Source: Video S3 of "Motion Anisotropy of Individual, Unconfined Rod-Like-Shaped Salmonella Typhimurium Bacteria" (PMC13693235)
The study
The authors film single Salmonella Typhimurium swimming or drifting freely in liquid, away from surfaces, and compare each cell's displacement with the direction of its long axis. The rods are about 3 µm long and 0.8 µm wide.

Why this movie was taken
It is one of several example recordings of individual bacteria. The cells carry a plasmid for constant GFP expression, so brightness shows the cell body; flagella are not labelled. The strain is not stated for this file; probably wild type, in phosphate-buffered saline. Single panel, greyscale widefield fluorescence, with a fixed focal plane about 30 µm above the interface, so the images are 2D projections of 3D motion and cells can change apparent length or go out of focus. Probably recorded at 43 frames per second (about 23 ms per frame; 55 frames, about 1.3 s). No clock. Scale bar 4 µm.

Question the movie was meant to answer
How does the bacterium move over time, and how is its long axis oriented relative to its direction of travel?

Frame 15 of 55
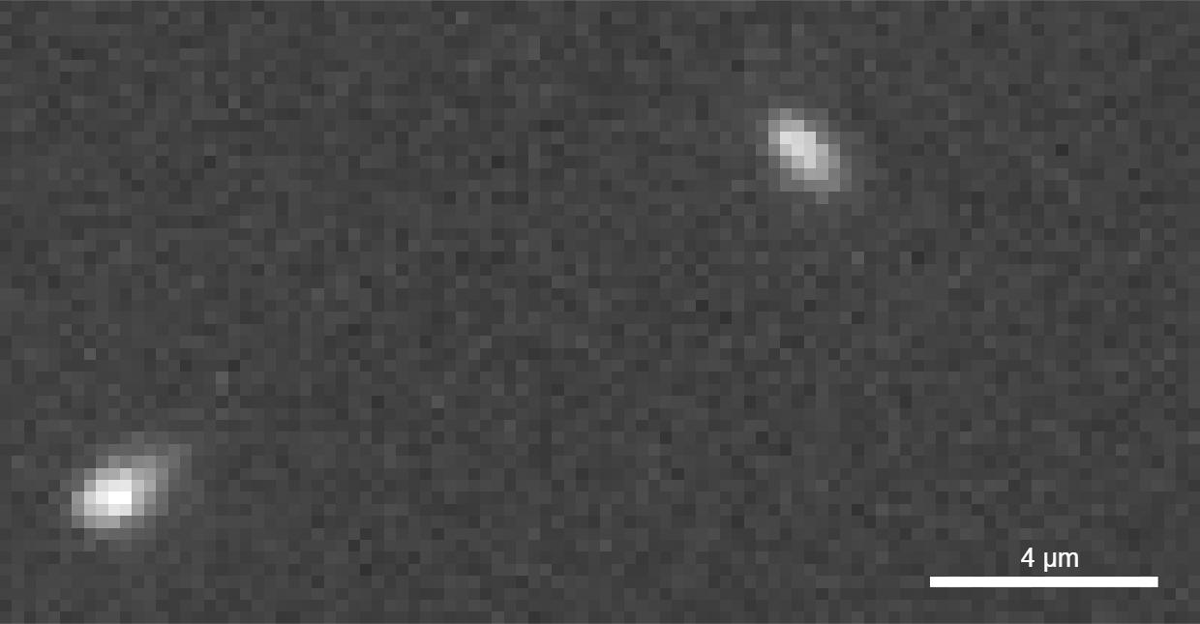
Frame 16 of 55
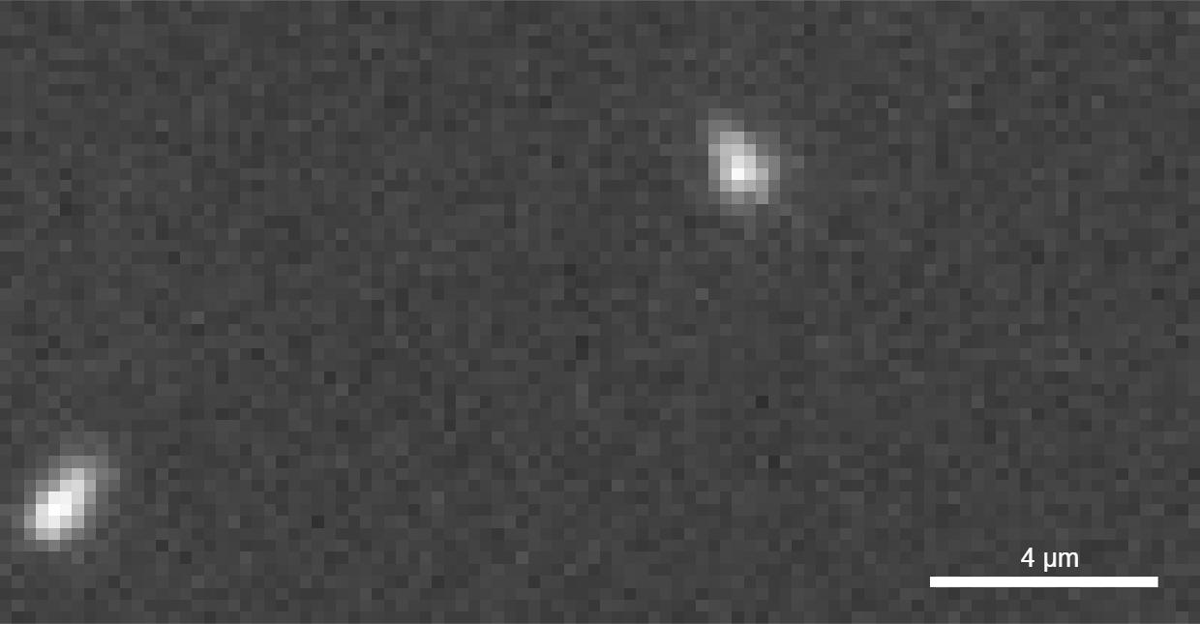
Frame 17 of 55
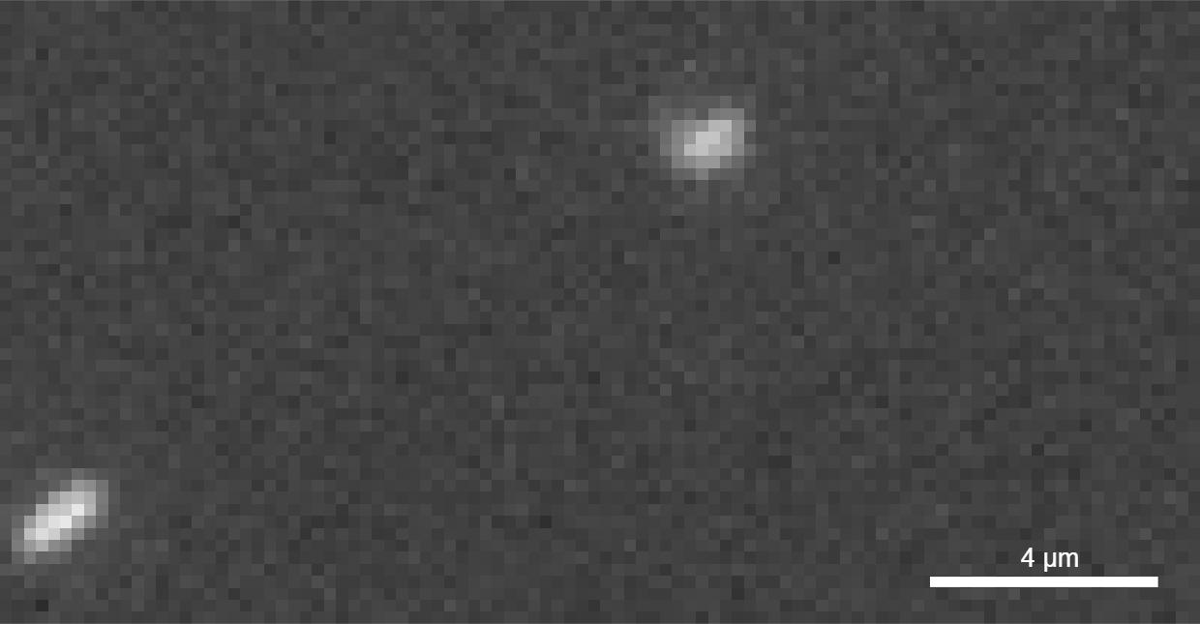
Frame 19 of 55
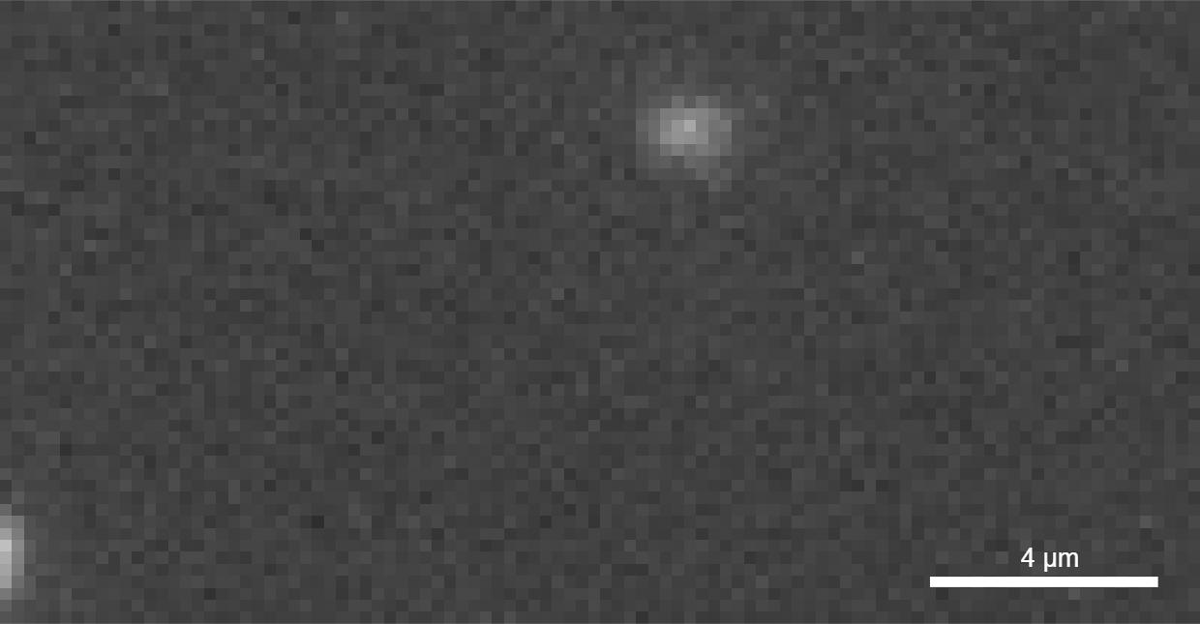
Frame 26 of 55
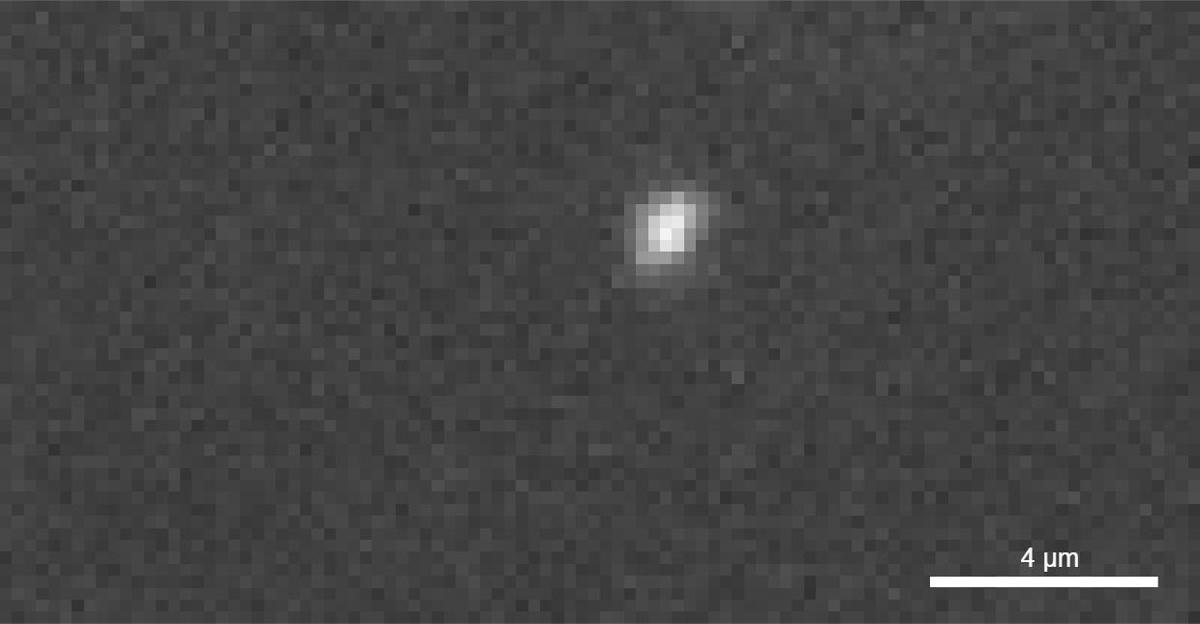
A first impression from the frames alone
Focus goes in, out and in again during the pause, so steady steep swimming cannot explain it. Seen: the rod is fairly sharp in frame 16, soft and dim in 19–22, and sharp again in 24–26, while it barely advances and its axis keeps swinging. Inference: a straight steep run would cross the focal plane once. In-out-in focus needs a reversal in depth, such as a tight loop, or very little depth travel at all. The blur in 19–22 is also much narrower than the haze of frames 5–7, so the depth excursion was probably small compared with the roughly 3.5 µm that 0.14 s at about 25 µm/s would give. This shifts weight from hidden depth travel toward a real loss of net thrust, such as a tumble or bundle rearrangement. The notes left these two about equal.

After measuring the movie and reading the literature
A swimming Salmonella stalls, turns, and swims on
In one event in one cell, a swimming Salmonella nearly stops advancing for about a fifth of a second while drifting roughly one micrometre out of focus and back, then leaves at about a right angle, which fits an ordinary tumble better than a dive out of view.

This concerns one event in one cell. The tests that would settle its cause, labelled flagella and a non-tumbling mutant, cannot be run here, and blur was calibrated by theory only.

The first reader saw the main bacterium go soft and sharp again while its sideways travel paused. The pixels agree: bright and narrow in frame 16, dim and wider in 18-22, bright by 24-26, with far less blur than on entry.

A model of a fluorescent rod seen through an oil lens into water gives a drift of about 0.7-1.4 µm beyond focus in frames 18-22 and a return by 24-26. This rests on the cell keeping its brightness. If brightness is left free, blur shape still favours the far side in 6 of 6 dim frames, but barely, and a smaller excursion on the near side fits almost as well at half to two-thirds brightness. The same shape test reads entering cells well and one departing cell poorly. Both solutions go out and come back.

The stall is firmer than its depth. Net three-dimensional speed is about 33 µm/s before the pause and 5.6-8.0 during frames 17-25 in all 10 model settings, at worst 9.2. A steep run or a loop of several micrometres at full speed is therefore unlikely. The heading changes by about 90° (95% 83-100). A drop in speed with a turn is how tumbles are recognised in this species (PMC8390861), so a tumble is my leading reading, at about 65%.

Several measurements count against a textbook tumble. A second turn, near 80° around frame 34, has no such stall. Speed recovers only partly until then, and the final heading lies within 20-40° of the first. The body also keeps moving, at 19-23 µm/s along its frame-to-frame path. A driven, tightly coiling detour remains possible, and the paper documents wide precession.

The reader's rule needs narrowing. Out-and-back focus alone does not show lost thrust: in a 250 fps movie another cell does this twice while still moving at 7-18 µm/s. None of the five other movies shows stall, focus excursion and right-angle turn together.

The paper uses this movie only for its lack of alignment; its Figure S3 sketches out-of-focus excursions as a tracking problem. Tumbles and 3D tracking by defocus are both known. The stall is real; its cause is probably ordinary and is not shown.

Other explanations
1. Steady steep run: under 3%. Worst-case depth speed 7.3 µm/s against 25-33 needed.
2. Loop of several µm at full speed: about 5%. No frame from 16 to 26 is more than about 1.6 µm from focus in any setting; motion within 23 ms is unseen.
3. Tight coil, sideways excursion or wide precession, still driven with little net progress: about 25%. For: raw path stays 19-23 µm/s, the final heading is close to the original, the paper shows wide precession. Against: precession elsewhere in this track coexists with 30 µm/s.
4. Dimming from tilt or motion blur, or true dimming, not depth: about 10% for the depth part. For: shape alone hardly tells the side. It would not restore the lost travel, since the sideways stall is read directly.
5. Camera, display or splice artefact: under 2%.

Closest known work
Nearest: PMC8390861 (passages opened). Salmonella Typhimurium tumbles identified in 2D tracks from a joint drop in speed and change of direction. Same species and signature; no depth. Mentions short tumbles of about 0.1 s; here about 0.19 s. Left as new: only a rough depth check on one event.
PMC4659942 (passages opened): 3D tracking from aberrated defocus patterns, tested on S. typhimurium; states that a still cell and one moving along depth look alike in projection. Its calibration is measured; mine is theoretical.
PMC8291660 (passages opened): E. coli tumbles are erratic motion in place, about 0.1 s, mean turn about 62-68°.
PMC11368818 (abstract in search only): 2D widefield images of microbes mix in 3D blur.

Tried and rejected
Aberration-free PSF could not separate the sides of focus in most frames. Depth scale could not be fixed (5-30 µm fit similarly). Free-brightness test of side in other cells: entering cells preferred the near side in 4 of 4 frames of other1 and in 4 of 4 of the second cell in this movie, one of these a tie (48.9 v 49.0); exit of other1 was undecided (83.5 v 83.3, 76.8 v 71.9, 73.9 v 74.7, 75.9 v 70.1). So the method is good for entry and weak for the far side. Simulation recovered depth (median error 0.07 µm, rms 0.32, 2 of 60 large outliers) but uses the same PSF. Two of 10 settings placed frames 19 and 21 on the other side. In other5 brightness was unrelated to speed (r 0.05); its depth is coarse because of saturation and unstable brightness fits; no clean wobble frequency.

